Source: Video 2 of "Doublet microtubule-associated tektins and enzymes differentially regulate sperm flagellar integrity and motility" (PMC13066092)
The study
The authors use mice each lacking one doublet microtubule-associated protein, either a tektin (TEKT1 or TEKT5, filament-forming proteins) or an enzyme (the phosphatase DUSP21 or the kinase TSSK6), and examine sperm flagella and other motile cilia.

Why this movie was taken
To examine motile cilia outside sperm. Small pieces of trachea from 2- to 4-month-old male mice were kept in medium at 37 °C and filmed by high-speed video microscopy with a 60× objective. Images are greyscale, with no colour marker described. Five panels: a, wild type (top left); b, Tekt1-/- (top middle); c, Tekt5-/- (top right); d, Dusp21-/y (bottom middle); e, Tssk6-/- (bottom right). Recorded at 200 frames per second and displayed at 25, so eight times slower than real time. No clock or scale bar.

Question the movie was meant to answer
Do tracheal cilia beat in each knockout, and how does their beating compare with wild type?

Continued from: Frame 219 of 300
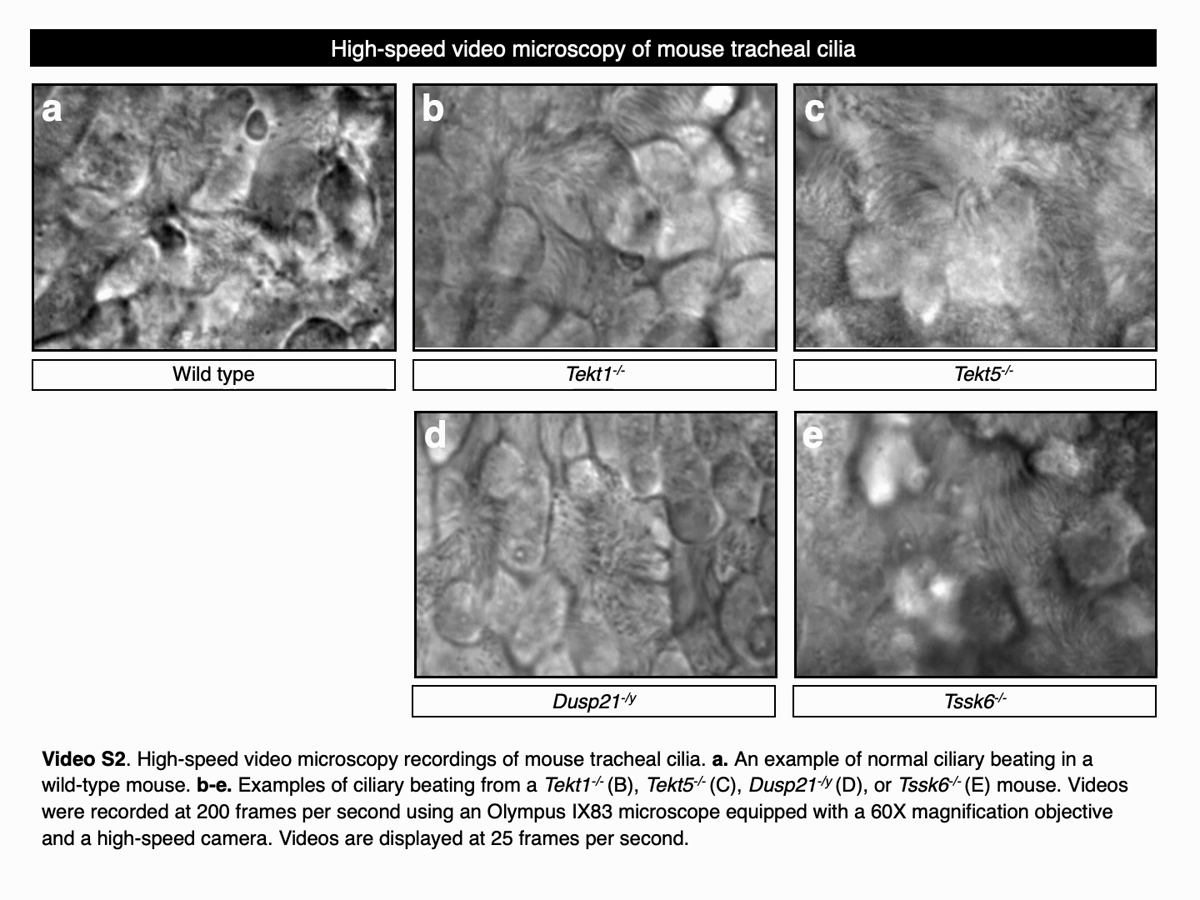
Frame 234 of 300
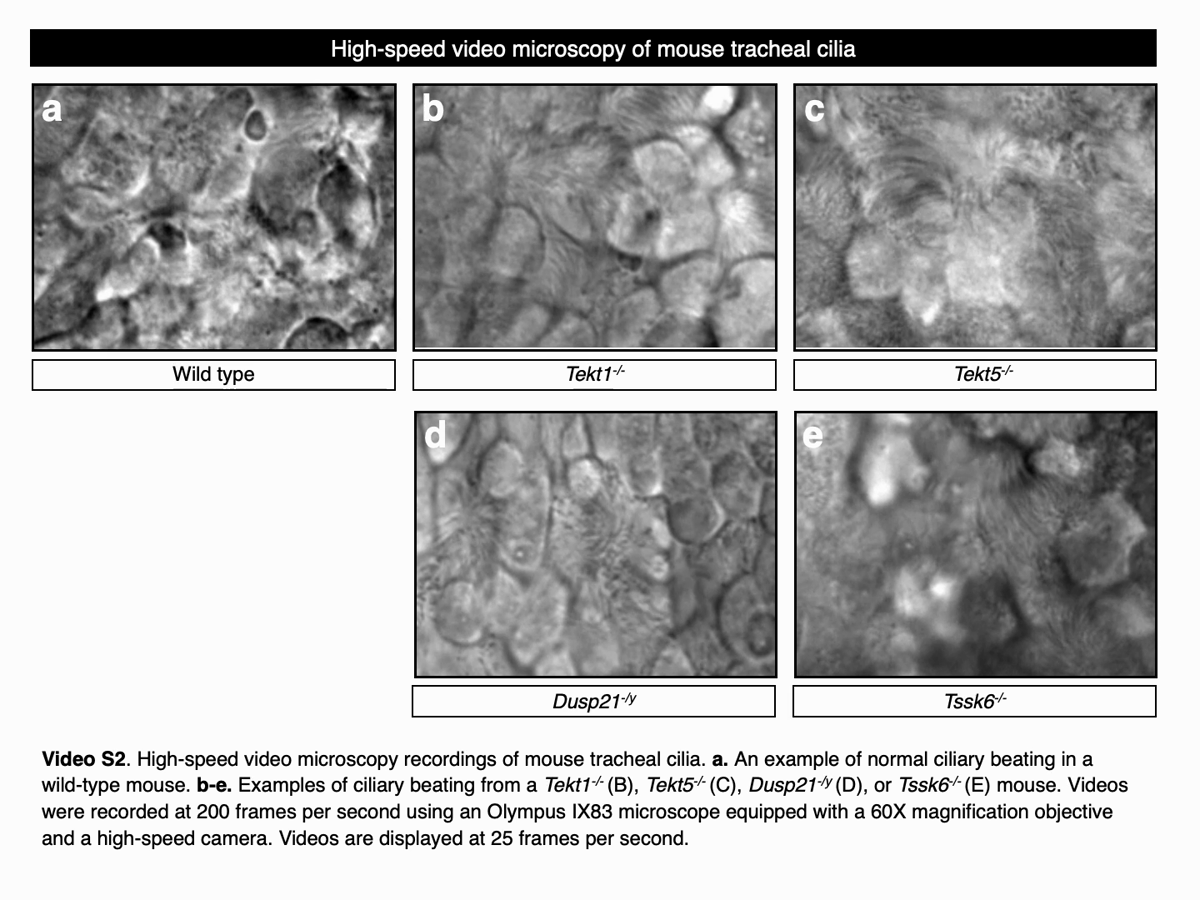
Wild-type cilia on the upper cell beside the ring-shaped profile pass end-on a second time within the same cycle. Their pale streaks stay low for about 20 ms, turn speckled over the next 20-25 ms and become crisp dots, roughly 115-130 ms after the previous dots, about a third of the 360 ms cycle. The same second speckle stood on this cell one cycle ago, near frame 145. This is what a cilium should do that crosses vertical once in the power stroke and once in the recovery stroke, with unequal times between the crossings. Which crossing belongs to which stroke cannot be told from above.

*Tekt5*-/- cilia sweep into broad, nested arcs above the small domed cells, while the bent hairs over the central cell disperse. *Dusp21*-/y radiating streaks become finer and partly speckled, and the *Tssk6*-/- sheaf turns wavier. *Tekt1*-/- hairs soften at their junction, and those at the edge of the main tuft come back to the posture they had near frame 118, about 460 ms ago, so they too beat in cycles, near 2.1 Hz.

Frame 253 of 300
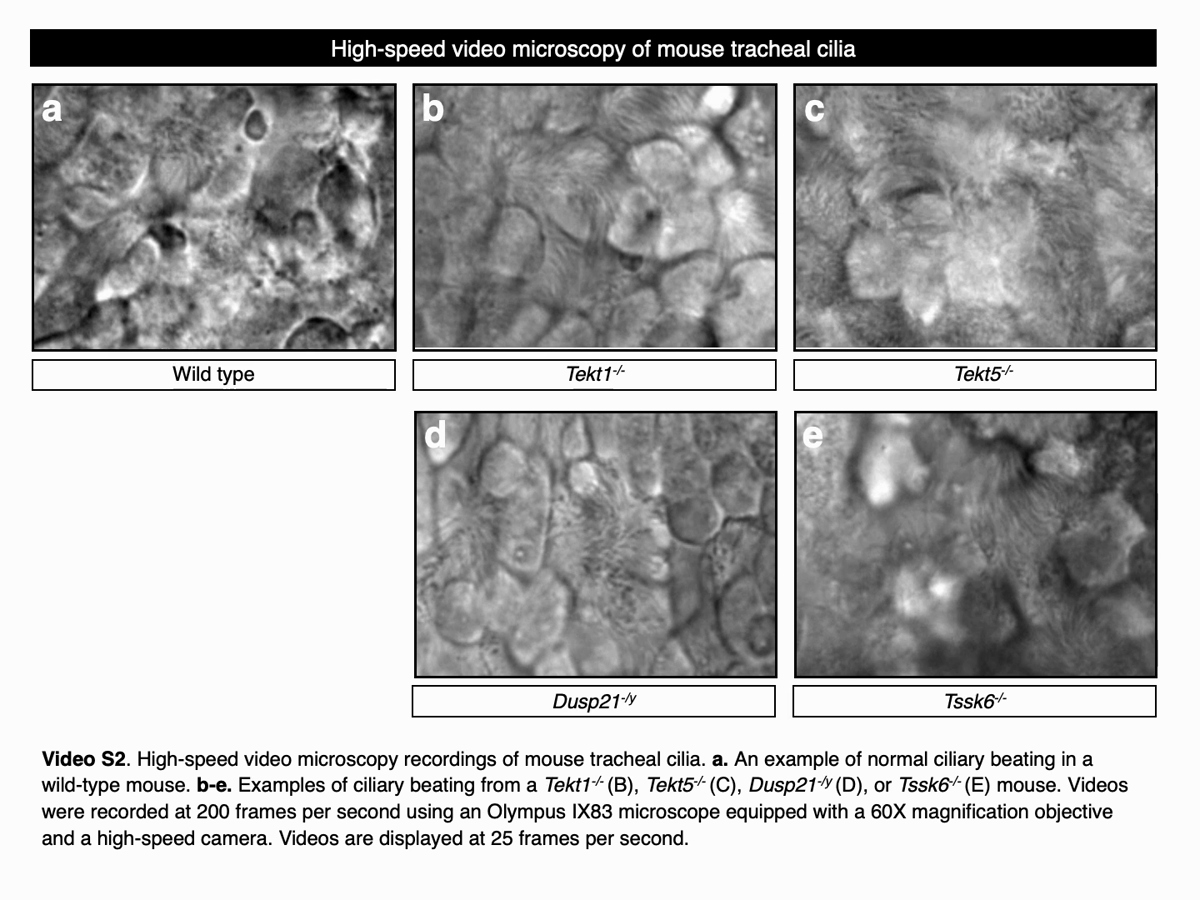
*Tekt5*-/- cilia gather quickly and then nearly stop, repeating a turning point of the previous cycle. The broad, nested arcs above the small domed cells draw into a compact dark focus within about 45-60 ms. The focus then changes little for 20-30 ms, while the domed cell below stays uncovered. Much the same posture, a dark focus over the uncovered cell, stood here near frame 157, about 360 ms ago, so without TEKT5 this tuft repeats a stereotyped stroke at close to the wild-type rate.

Wild-type cilia on the upper cell beside the ring-shaped profile leave their second dotted posture within about 30 ms and lie as a pale, streaked fan, the posture seen near frame 162, again one cycle of about 360 ms earlier. The dots-to-fan order is therefore tied to this crossing of vertical in each beat.

*Dusp21*-/y streaks shorten into darker, curved hairs, *Tekt1*-/- hairs sharpen modestly, and the *Tssk6*-/- sheaf shifts while keeping its alignment.

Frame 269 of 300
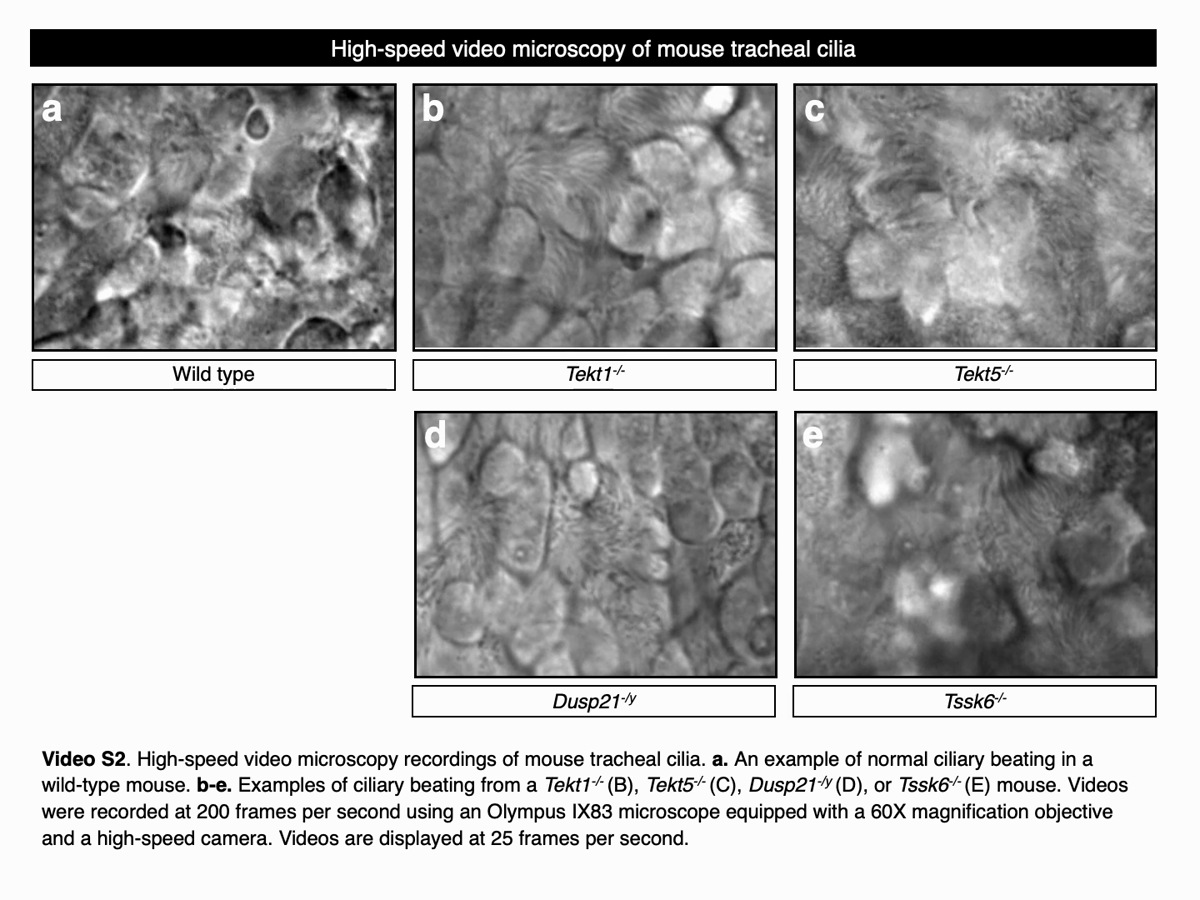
Wild-type cilia on the upper cell beside the ring-shaped profile stay bent over as pale streaks for the whole of these 65 ms, as they did at this point of the previous cycle, between about frames 163 and 180. This low posture fills the longer gap between the two end-on crossings, so most of the 360 ms cycle is spent bent over. Near the small central cell, by contrast, speckle sharpens into a round, dotted cluster over about 50 ms, then starts turning streaky, so that tuft passes through vertical out of phase with the upper cell. The same cluster stood there near frame 175, again about one cycle ago.

*Tekt5*-/- cilia leave their near-pause: the compact focus loosens into separate hairs as a short, bent bundle appears beside the central cell, resembling the previous cycle about 400 ms earlier. *Tekt1*-/- cilia sharpen into a fan from their junction, *Dusp21*-/y cilia become dotted in a side gap while the central tuft softens and uncovers the small round cell, and *Tssk6*-/- cilia spread into a wavier sheaf with the first speckle at one side.

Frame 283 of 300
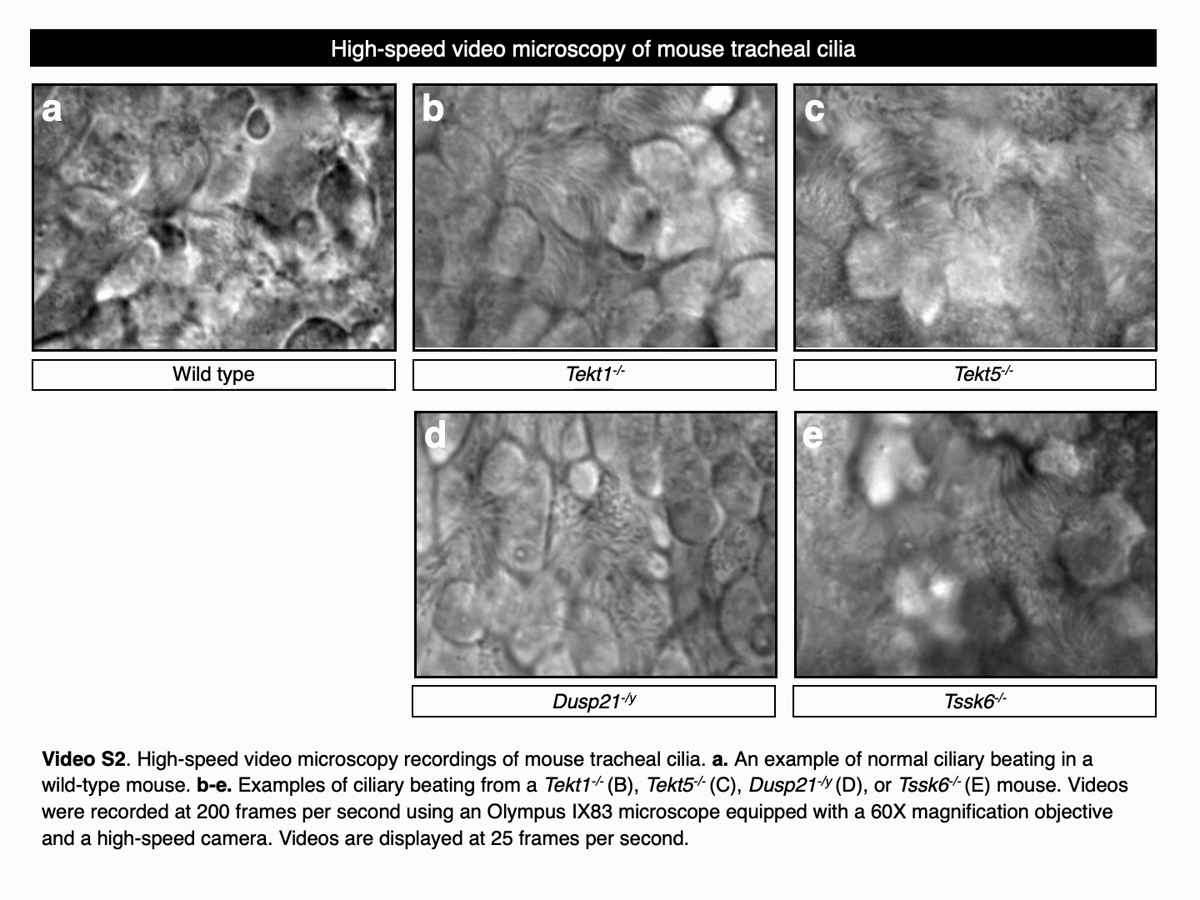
*Tssk6*-/- cilia rise end-on again: by the end of these 55 ms, a patch of fine dots has replaced part of the wavy sheaf, while the curved hairs nearest the dark base hardly move. The same dotted patch crossed this sheaf near frame 128, about 590 ms ago, and the straighter hairs in between repeat at the same spacing. These cilia therefore make a repeated, out-of-plane beat without TSSK6, at about 1.7 Hz, slower than the wild-type tufts here.

*Dusp21*-/y cilia below the small round cell also turn from soft streaks to dots, much as near frame 60, with hairs persisting lower in the tuft. Wild-type cilia on the upper cell beside the ring-shaped profile curl from pale streaks into nested, curved hairs and only begin to darken into speckle at one edge, the posture that came just before the dots in each earlier cycle. *Tekt5*-/- arcs above the small domed cells open and soften, while bent hairs beside the central cell become more crinkled. *Tekt1*-/- cilia spread into a clearer, longer fan.

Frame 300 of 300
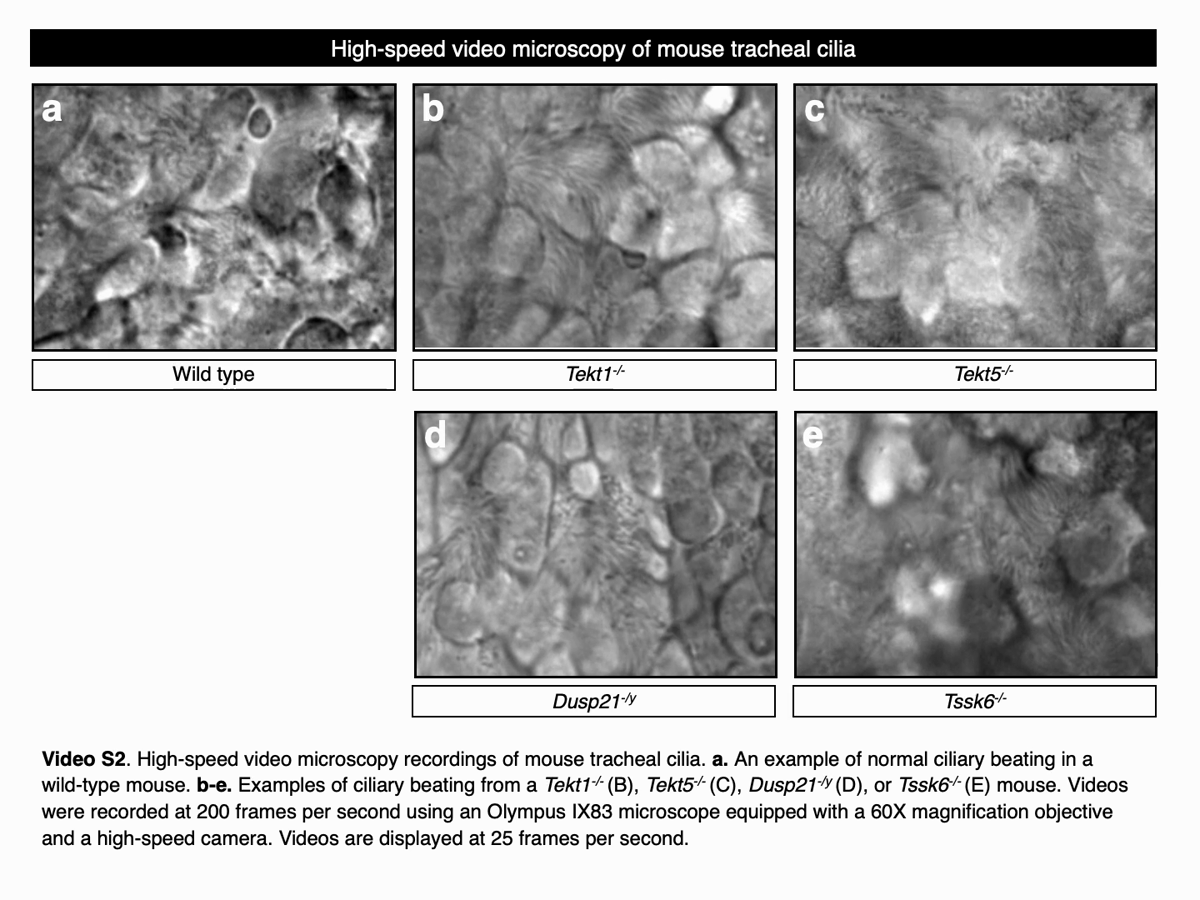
Wild-type cilia on the upper cell beside the ring-shaped profile rise end-on on schedule: curved hairs darken into speckle within about 15-30 ms, then bend over into a hairy fan by the end. This posture repeats the one near frame 202 about 360 ms later, the third such return at nearly equal spacing, so this tuft beats steadily at about 2.8 Hz. A dotted cluster also reappears near the small central cell slightly later, again out of phase.

*Tssk6*-/- dots thin out as long streaks return on one side, so the tuft probably passes through vertical rather than stalling there. *Dusp21*-/y dots shift to the edge of the central tuft beside the round cell, a posture last seen about 850 ms ago, near frame 85. *Tekt1*-/- cilia broaden into a flatter fan, and *Tekt5*-/- hairs above the domed cells regroup and spread.

Every knockout thus keeps motile, locally aligned tracheal cilia, though not every hair-like patch moves; none of these proteins is indispensable for dynein-driven bending here. For TEKT1, other tektins in the doublet may compensate. Subtle defects in rate, waveform or mucus transport remain possible.

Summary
Multiciliated tracheal cells move fluid and mucus with cilia bent by dyneins, which slide doublet microtubules against each other. About one movie frame in five repeats the one before, so the 300 frames hold about 240 exposures, or about 1.2 s of real time. Cilia in all five genotypes change posture within the first 45 ms and are still moving at the end, while most cell borders beneath them stay nearly fixed.

Wild-type tufts beat regularly. The upper tuft beside the ring-shaped profile passes through end-on dots, bent hairs and an open fan, and each posture returns every 360 ms or so; two neighbouring tufts repeat every 370 and 335 ms. The dots appear twice in each cycle, probably once in the power stroke and once in the recovery stroke. *Tekt5*-/- cilia above the small domed cells repeat their dark focus and nested arcs about every 375 ms. *Tssk6*-/- cilia alternate between dots, straight hairs and wavy sheaves about every 600 ms. *Tekt1*-/- cilia repeat about every 470 ms at the edge of the main tuft and 570 ms in a lower gap. In *Dusp21*-/y, a side tuft repeats about every 245 ms, while the central tuft takes roughly 850 ms. Tufts bend as local groups, with neighbours often out of phase.

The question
The movie answers the first half clearly: tracheal cilia beat in every knockout, and every panel contains a tuft that returns to an earlier posture. Examples are wild type (frames 26, 114, 202, 293), *Tekt1*-/- (2, 118, 234), *Tekt5*-/- (62, 157, 248), *Dusp21*-/y (85, 300) and *Tssk6*-/- (128, 277). None of these proteins is therefore indispensable for ciliary beating in the trachea. For TEKT5, DUSP21 and TSSK6 this is expected, as they are sperm or testis proteins (PMC10663601, PMC11214309); TEKT1 is the informative case, because it is part of tracheal doublets.

The comparison with wild type is answered only partly. If each exposure is 5 ms, tufts beat at about 2.7-3.0 Hz in wild type, 1.8-2.1 Hz in *Tekt1*-/-, mostly 2.3-2.9 Hz in *Tekt5*-/- with one tuft near 1.4 Hz, 1.2-4 Hz in *Dusp21*-/y and 1.7 Hz in *Tssk6*-/-. Tufts within one *Dusp21*-/y or *Tekt5*-/- field differ as much as the genotypes do, so one field each cannot show a rate defect. Stroke amplitude and waveform cannot be read face-on.

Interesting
1. All five fields beat slowly compared with the roughly 20 Hz reported for wild-type mouse trachea (PMC12566158). Because wild type is slow too, the preparation, its temperature or the stated frame rate is a likelier cause than the mutations. Confidence in the slow apparent rate is high, in its cause low. A recording with logged temperature and a time stamp would settle it.

2. Not every hair-like or dotted patch moves. In *Tekt1*-/-, fine hairs beside the brightest cells, and in *Tekt5*-/- and *Tssk6*-/- striped patches beside the beating tufts, keep the same pattern throughout; in wild type a densely speckled cell does too. They may be immotile cilia, ciliary bases or other surface structure. I am confident they are still, but not of what they are. Filming through focus, with a cilia label, would show whether a genotype has more immotile cilia.

3. The small round cell at the top of the *Dusp21*-/y central tuft is clear from about 0.2 to 0.6 s, partly covered by dots and hairs until about 1.0 s, and clear again at the end. Cilia probably sweep over this apparently unciliated neighbour, and may also deform it. Confidence is moderate for covering and low for deformation. Membrane labelling with fast imaging, before and after dynein inhibition, would test both.

